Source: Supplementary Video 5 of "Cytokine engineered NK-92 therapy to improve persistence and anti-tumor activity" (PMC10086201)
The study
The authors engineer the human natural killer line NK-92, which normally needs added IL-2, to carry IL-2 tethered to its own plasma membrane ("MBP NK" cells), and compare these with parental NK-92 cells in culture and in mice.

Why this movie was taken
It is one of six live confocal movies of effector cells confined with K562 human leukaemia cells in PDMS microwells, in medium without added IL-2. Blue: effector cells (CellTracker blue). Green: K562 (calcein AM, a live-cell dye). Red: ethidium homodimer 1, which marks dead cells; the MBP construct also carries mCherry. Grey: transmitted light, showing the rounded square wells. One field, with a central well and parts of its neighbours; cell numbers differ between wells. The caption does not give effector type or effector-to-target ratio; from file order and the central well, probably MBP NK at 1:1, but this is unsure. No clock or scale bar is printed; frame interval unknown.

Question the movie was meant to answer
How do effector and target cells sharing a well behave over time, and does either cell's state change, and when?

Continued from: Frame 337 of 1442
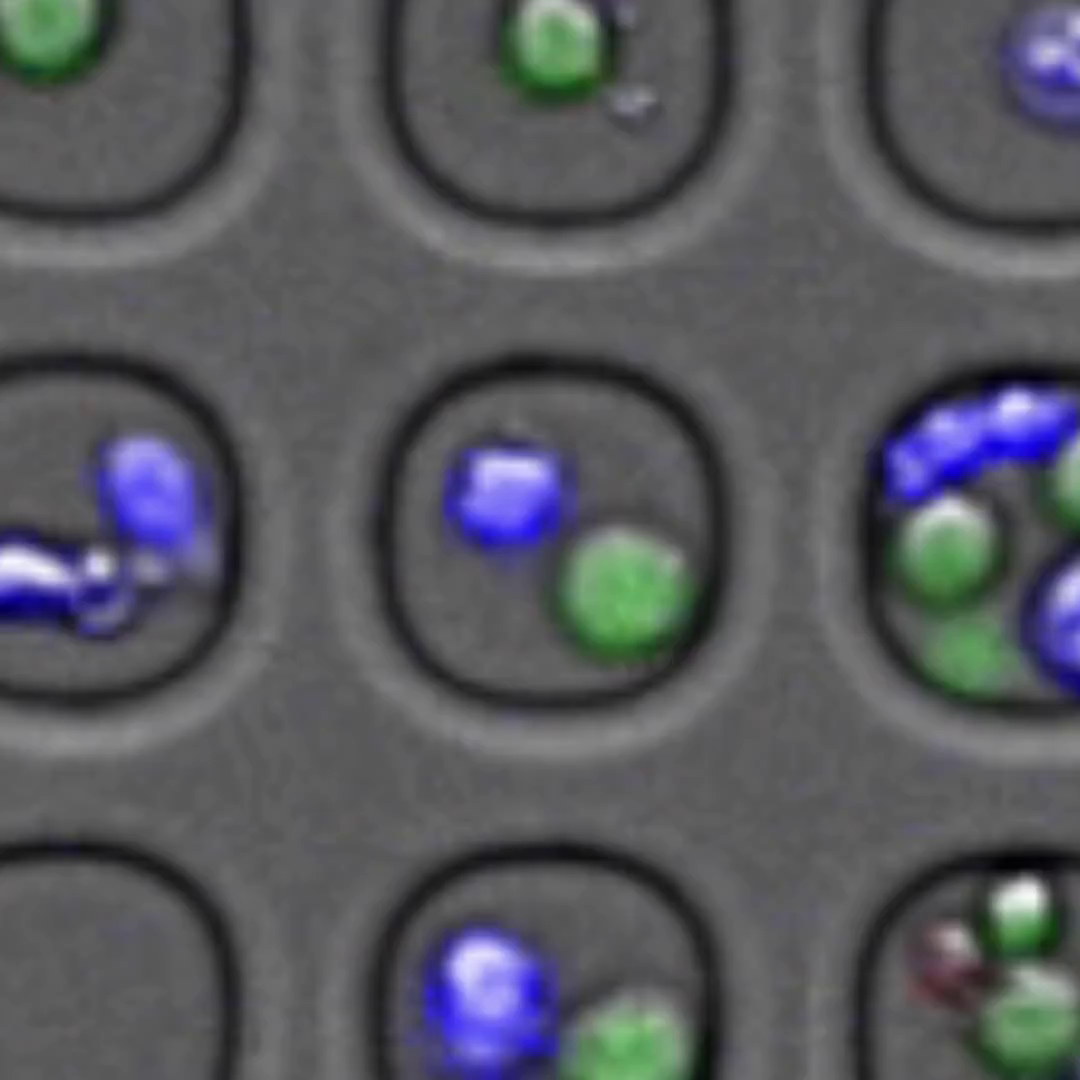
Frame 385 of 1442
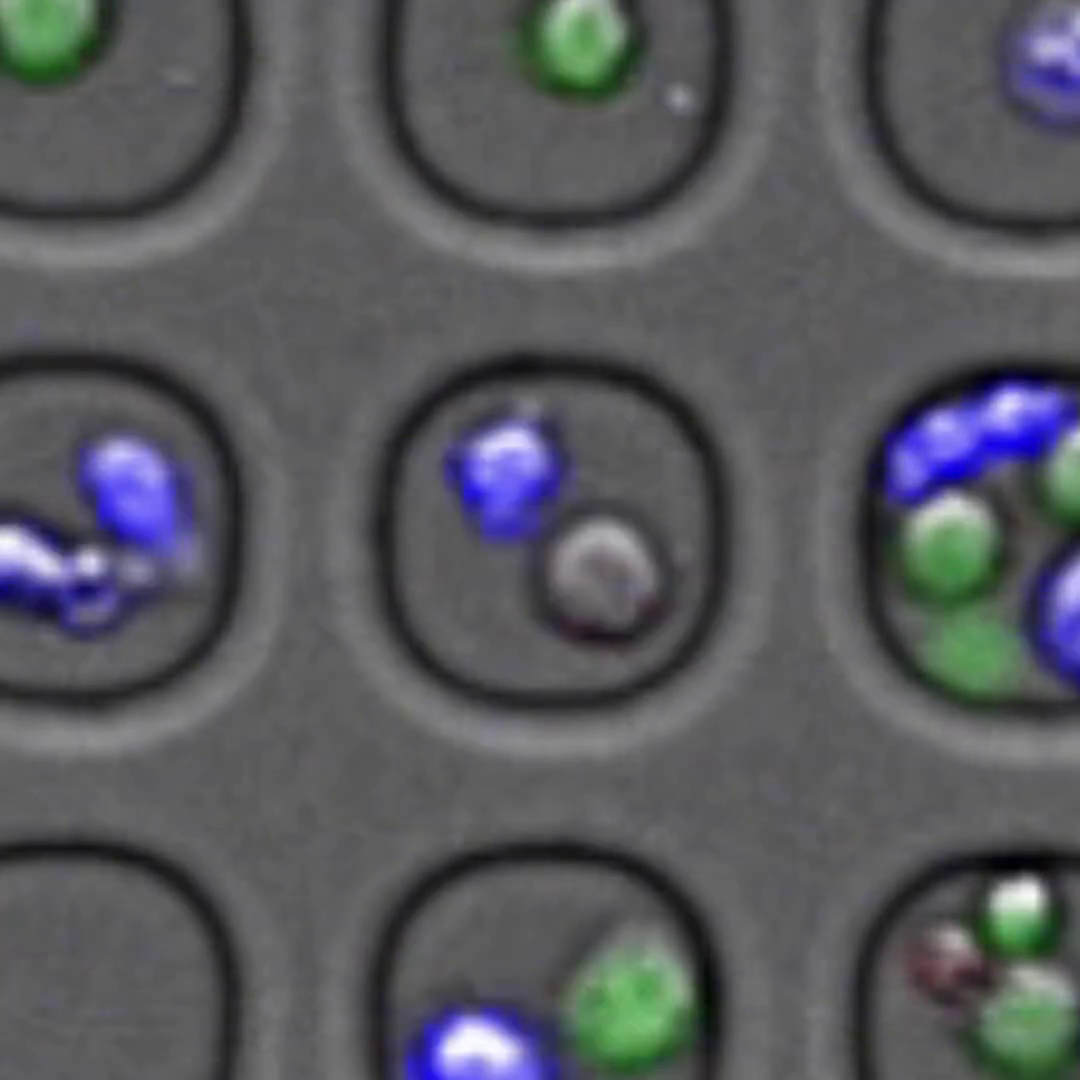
The K562 in the central well has died: its plasma membrane failed abruptly. It swelled a little further with its calcein intact, then lost essentially all of it between one image and the next, while targets in other wells kept theirs. Bleaching therefore cannot explain this loss. A faint ethidium-channel signal now edges the cell, as expected if dye is only starting to reach its nucleic acids. The corpse is round, sharp-rimmed and smaller than the swollen cell, without obvious blebs, so swelling followed by sudden rupture, rather than fragmentation, led to its death.

The effector had tapered toward this target behind spiky rear protrusions, and is now compact with its CellTracker retained and a gap between the two cells. Perforin and granzymes delivered during an earlier narrow contact could have killed the K562, since pores let in water as well as granzymes. No contact is evident in the images just before rupture, however, and no delivery is visible, so a delayed effect of an earlier hit and spontaneous death both remain possible.

In the well below, the effector and the calcein-retaining K562 have moved apart.

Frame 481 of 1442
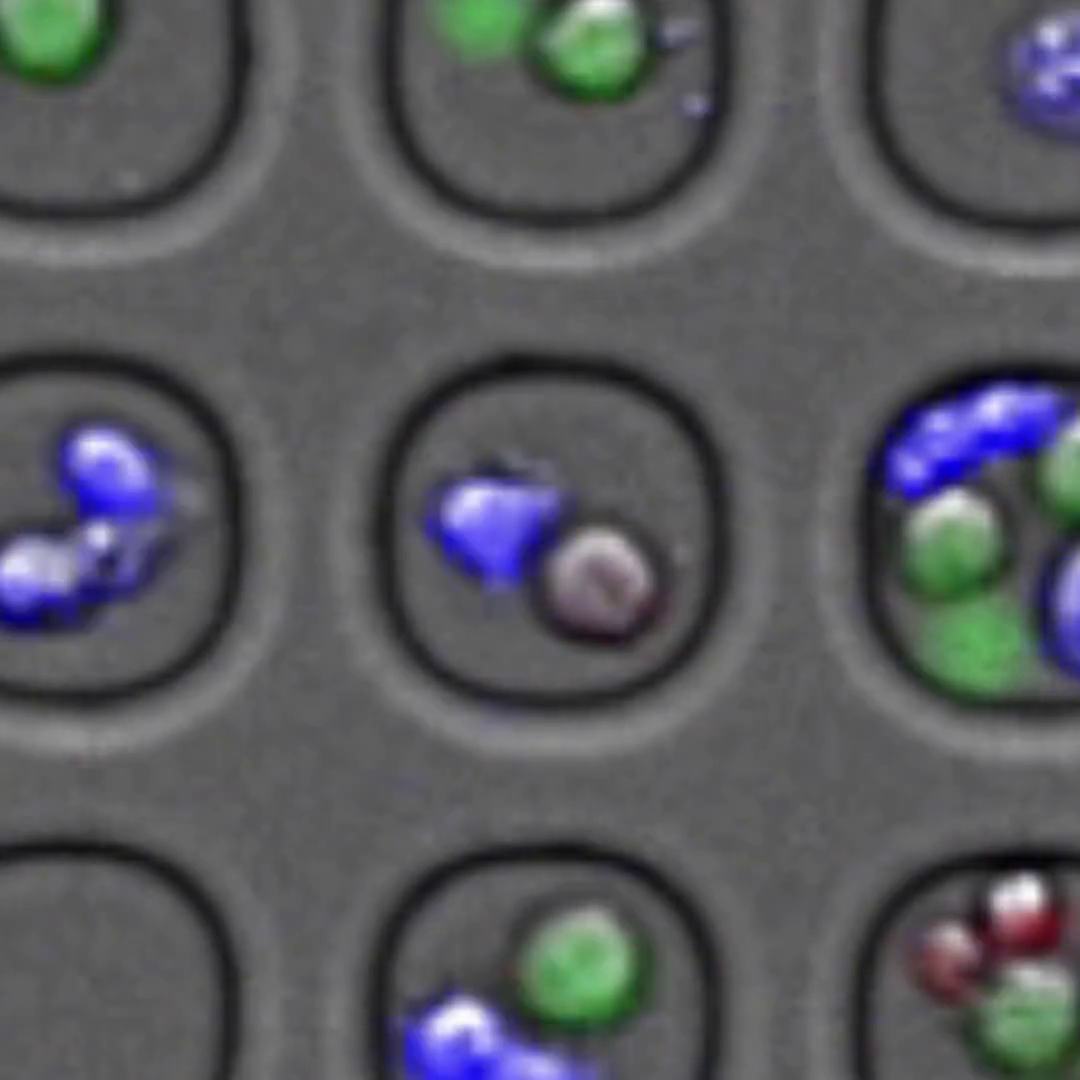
Both K562 death in the central well and a new death in the lower corner well follow the same order: calcein escapes first, then ethidium homodimer builds up. The central corpse takes up the dye slowly and stays round, so its leaky membrane probably holds together while the dye gradually reaches nucleic acid. In the corner well, the second small body abruptly loses its calcein, looks briefly unlabelled, then gains a stronger ethidium-channel signal than the central corpse. Its larger K562 neighbour keeps calcein, so damage is again cell by cell; the effector of that well is out of view now, so the cause remains open.

A second smooth, calcein-filled lobe has appeared, on the K562 in the well above, where only small CellTracker-positive pieces are in view. The K562 beside it becomes pointed toward the lobe, as if cytosol were being driven out at that pole, while the lobe of the crowded-well K562 grows. Both cells still hold calcein, so these are probably sealed blebs.

The central effector outlives its target. It keeps its CellTracker signal, passes through angular and rounded forms, then moves down beside the corpse and pushes a corner onto it, so it has not lost motility. In the well below, the effectors stretch out and the K562 shifts back toward them, still calcein-positive.

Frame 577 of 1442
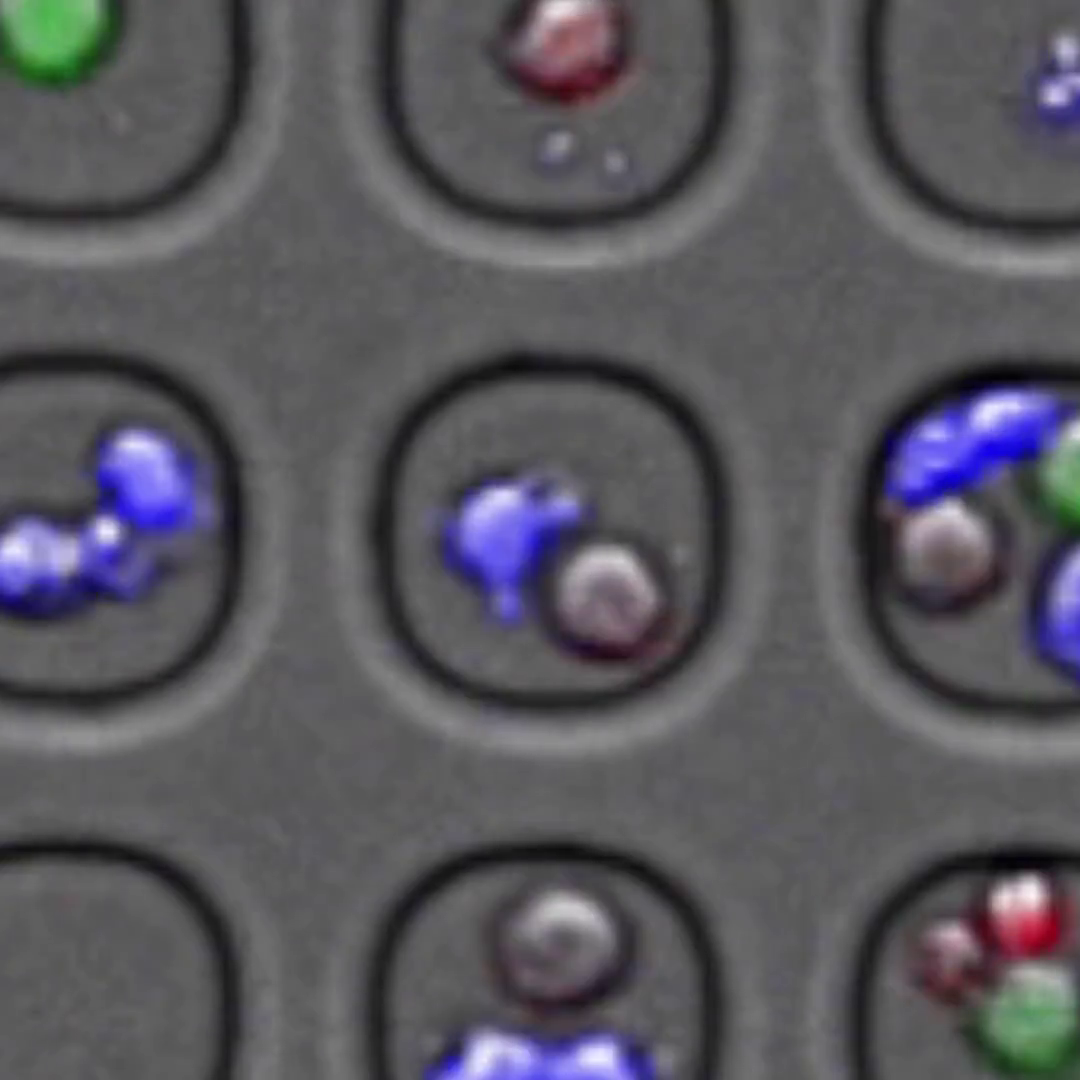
Membrane failure now spreads to K562 cells in three more wells, at separate times. The target in the well above loses its calcein first and then steadily gains ethidium homodimer; two images later, the K562 in the well below and one in the crowded well lose theirs within the same image step. The corner K562 and the one in the upper side well keep their dye, so this is cell-by-cell lysis, not bleaching.

In both the upper and crowded wells, a smooth calcein-filled lobe vanishes in the same step as its K562, the crowded-well lobe having first grown nearly as wide as the cell. That shared fate indicates one connected cytoplasm, so the lobes were probably large blebs. Such swelling before rupture fits pore damage with osmotic lysis.

Effectors lie close to the new corpses in the lower and crowded wells, making perforin killing likely there, though no delivery is visible; the upper well shows only small CellTracker-positive pieces, so its cause is open. An effector also fails: in the upper well beside the crowded one, a swollen, granular effector abruptly loses the pale cell body around its granules and becomes small, with no ethidium yet. The central effector stays beside its corpse, still extending protrusions.

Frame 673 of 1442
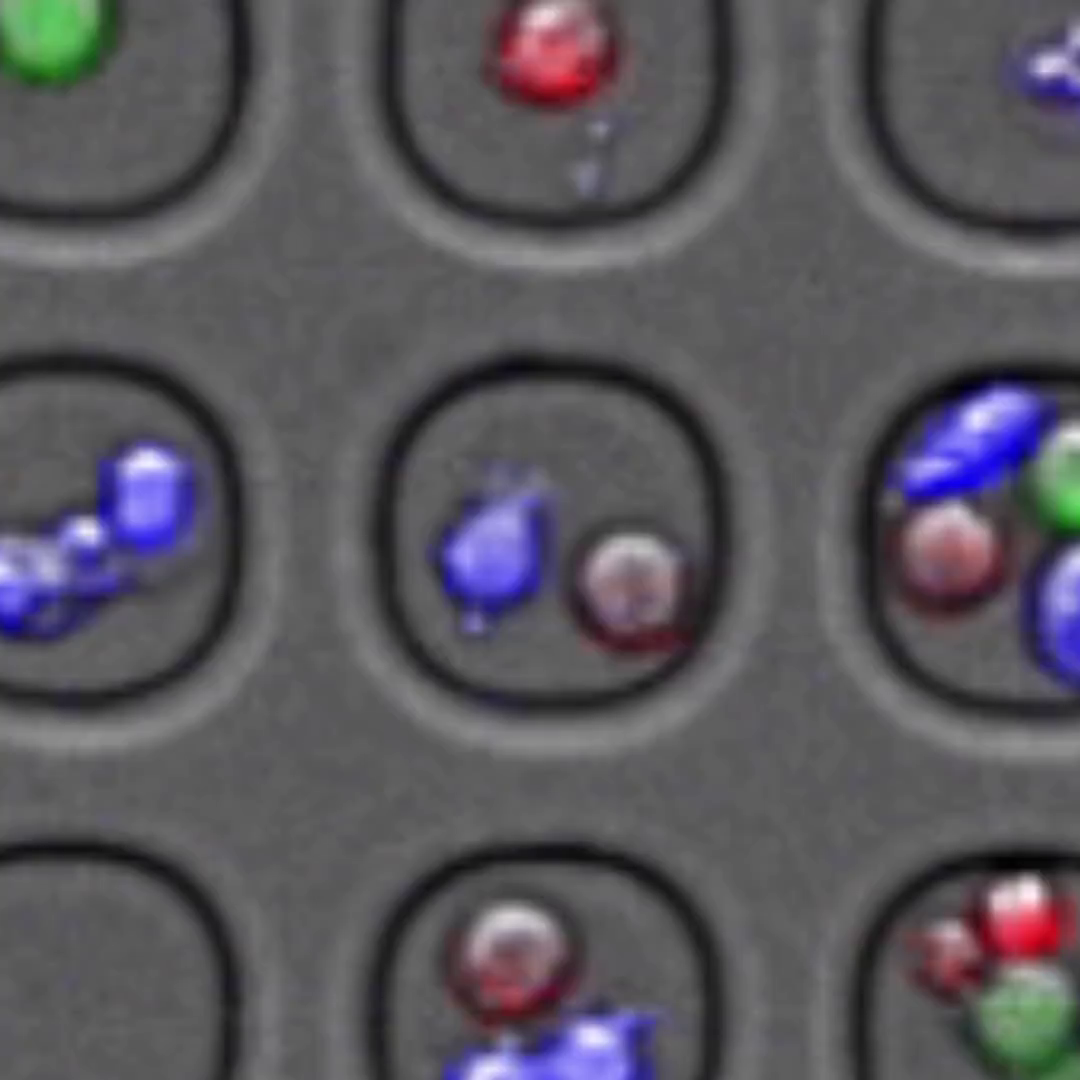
The deaths noted earlier are being completed, and no further K562 in view loses its calcein. In the well below and in the crowded well, the corpses had no more than a trace of ethidium homodimer just after losing calcein, and both now gain it gradually. This confirms that their membranes failed, since simple fading of calcein would not admit the dye. The upper-well corpse now stains about five times more strongly than the central one, which died earlier, so uptake depends on more than time since rupture. Leak size or exposure of nuclear DNA probably differs, though focus may contribute.

The K562 in the lower corner well now puts out a smooth calcein-filled lobe beneath it, like those that preceded lysis in two other wells, while its main body keeps its dye.

The central effector has let go of its dead target: it retracted its contacting projections, rounded up and opened a clear gap, then became angular and extended new fine protrusions. In other work, cytotoxic lymphocytes detach from dying targets and can kill again (PMC4820656), but this effector has no second target. It keeps its CellTracker and excludes ethidium, so it remains viable.

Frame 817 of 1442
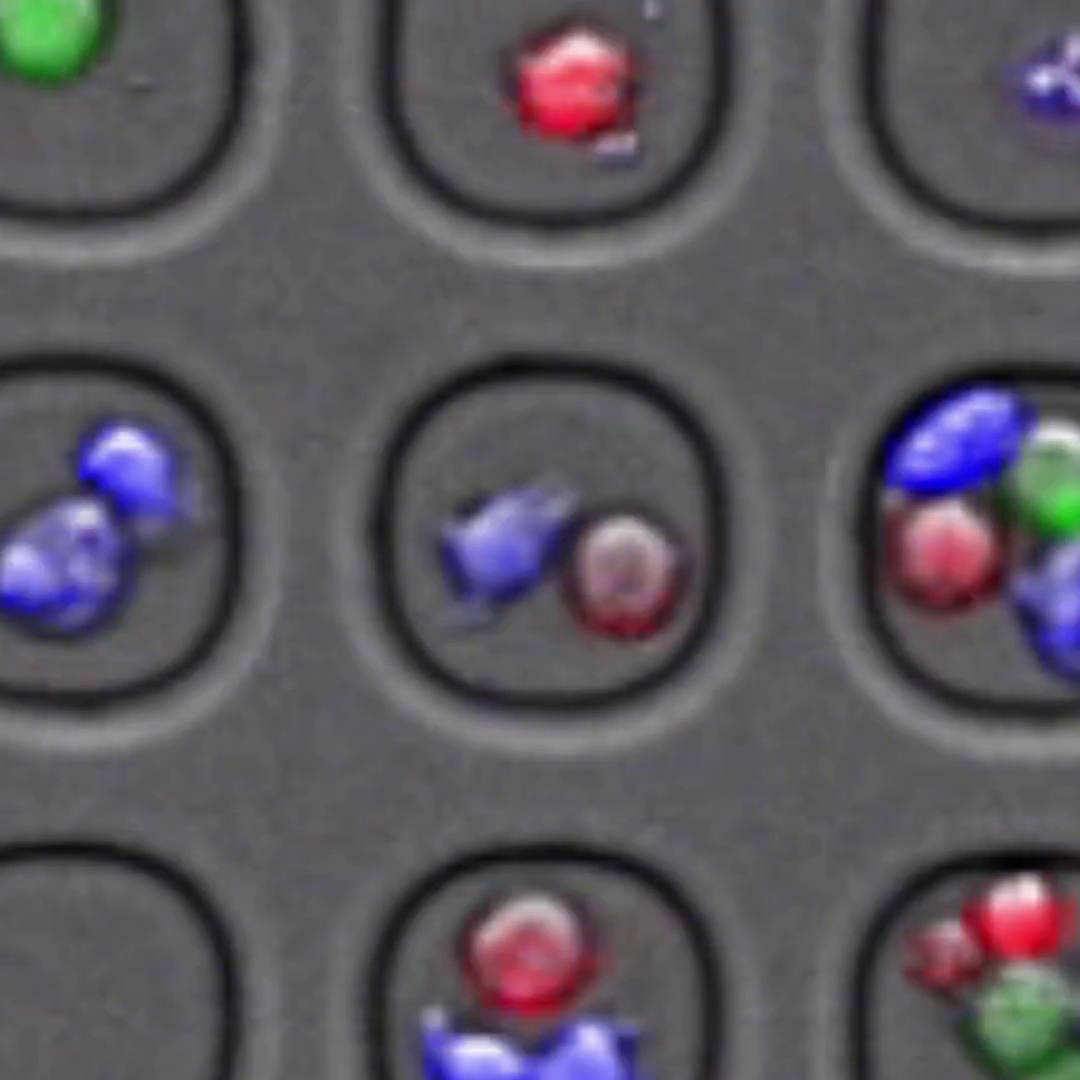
The surviving effectors stay active after the burst of killing, and no further K562 in view loses its calcein. The central effector has not left its corpse for good. It repeatedly becomes compact and then spiky, keeps an arm extended past the corpse's upper side, and now lies very close to it again. With no other target in the well, this is probably renewed probing rather than another attack. Its CellTracker looks paler and its outline has shrunk, while neighbouring effectors stay bright, so this cell is probably losing dye or thinning rather than sharing a general fade. It still excludes ethidium, so it is not evidently dying.

The corpses in the lower, crowded and central wells all keep gaining ethidium homodimer as dye reaches more nucleic acid; the central one gains about half again but stays the weakest of the whole corpses. The upper corpse, already strongly stained, becomes angular, perhaps as its unsupported cell body collapses. The shrunken, granular effector in the upper well beside the crowded one also takes up ethidium-channel signal gradually, which confirms that it died. The K562 in the lower corner well keeps both its calcein and its lobe.

In the side well, an effector gathers from an elongated form into a broad, mottled oval against its companion, so its cortex is still contractile, though the mottling may reflect vacuoles or stress.

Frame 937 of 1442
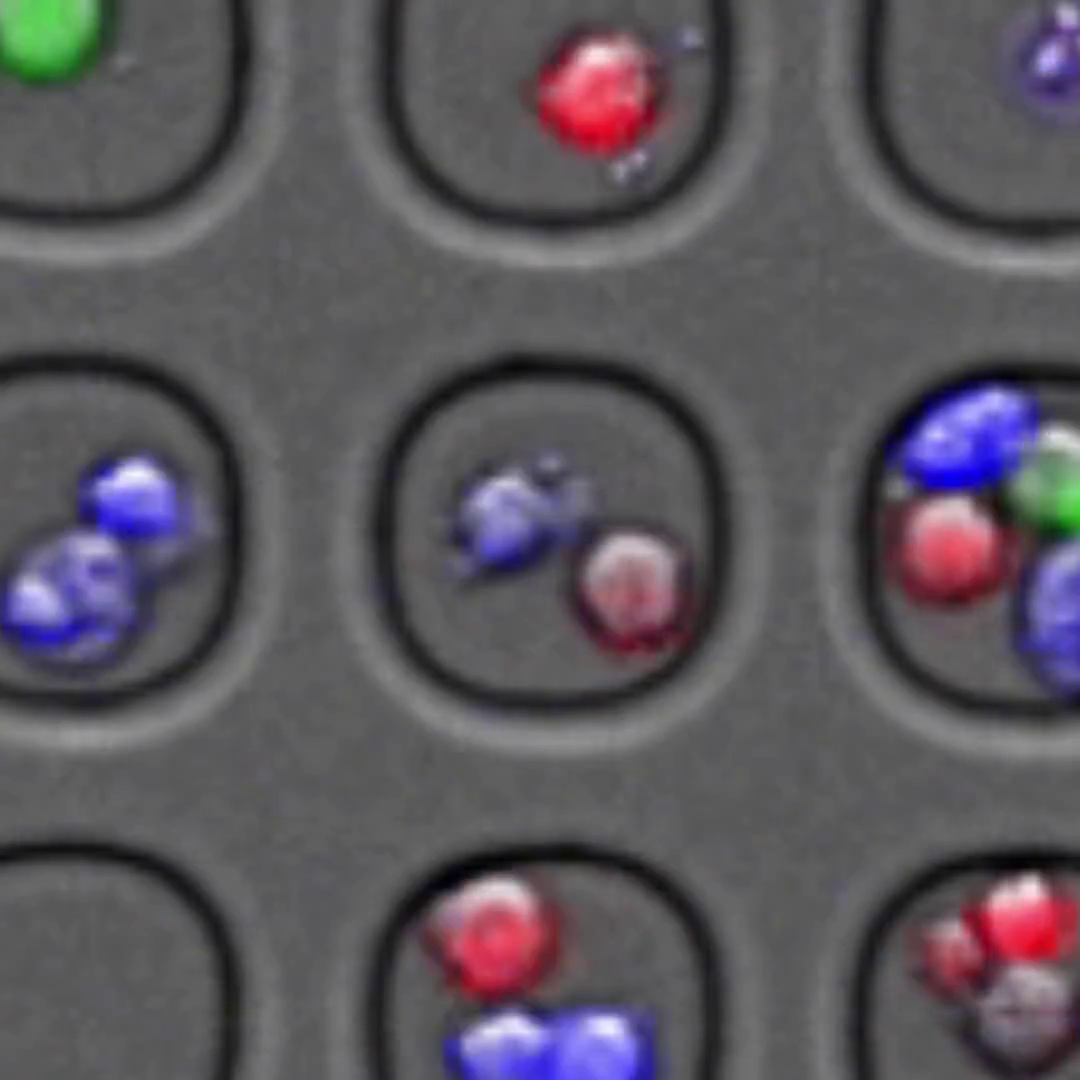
The last K562 in the lower corner well has now lost its membrane barrier. It held its calcein through most of this interval, then lost it in a single image step together with the calcein-filled lobe beneath it, and now shows only a faint ethidium-channel signal. This is the same leak-first order as in the earlier deaths, and again lobe and cell empty together, which supports the lobe being a bleb of that cell. K562 cells in the crowded and upper side wells stay calcein-positive, so this is local lysis; an effector was seen beside this K562 earlier, but none is in view at lysis, so the cause is unproven.

The central effector now looks less healthy. It pulled away from the corpse, rounded up and became smaller and paler, with knobbly projections or small bodies on its surface. Shrinkage with blebbing would fit early apoptosis, so "renewed probing" may have been too generous. It still excludes ethidium, and retraction followed by new protrusions could look similar.

In the well below, two effectors round up side by side, still strongly CellTracker-positive, as the corpse shifts away and keeps gaining ethidium homodimer. Decline is therefore not shared by all effectors.

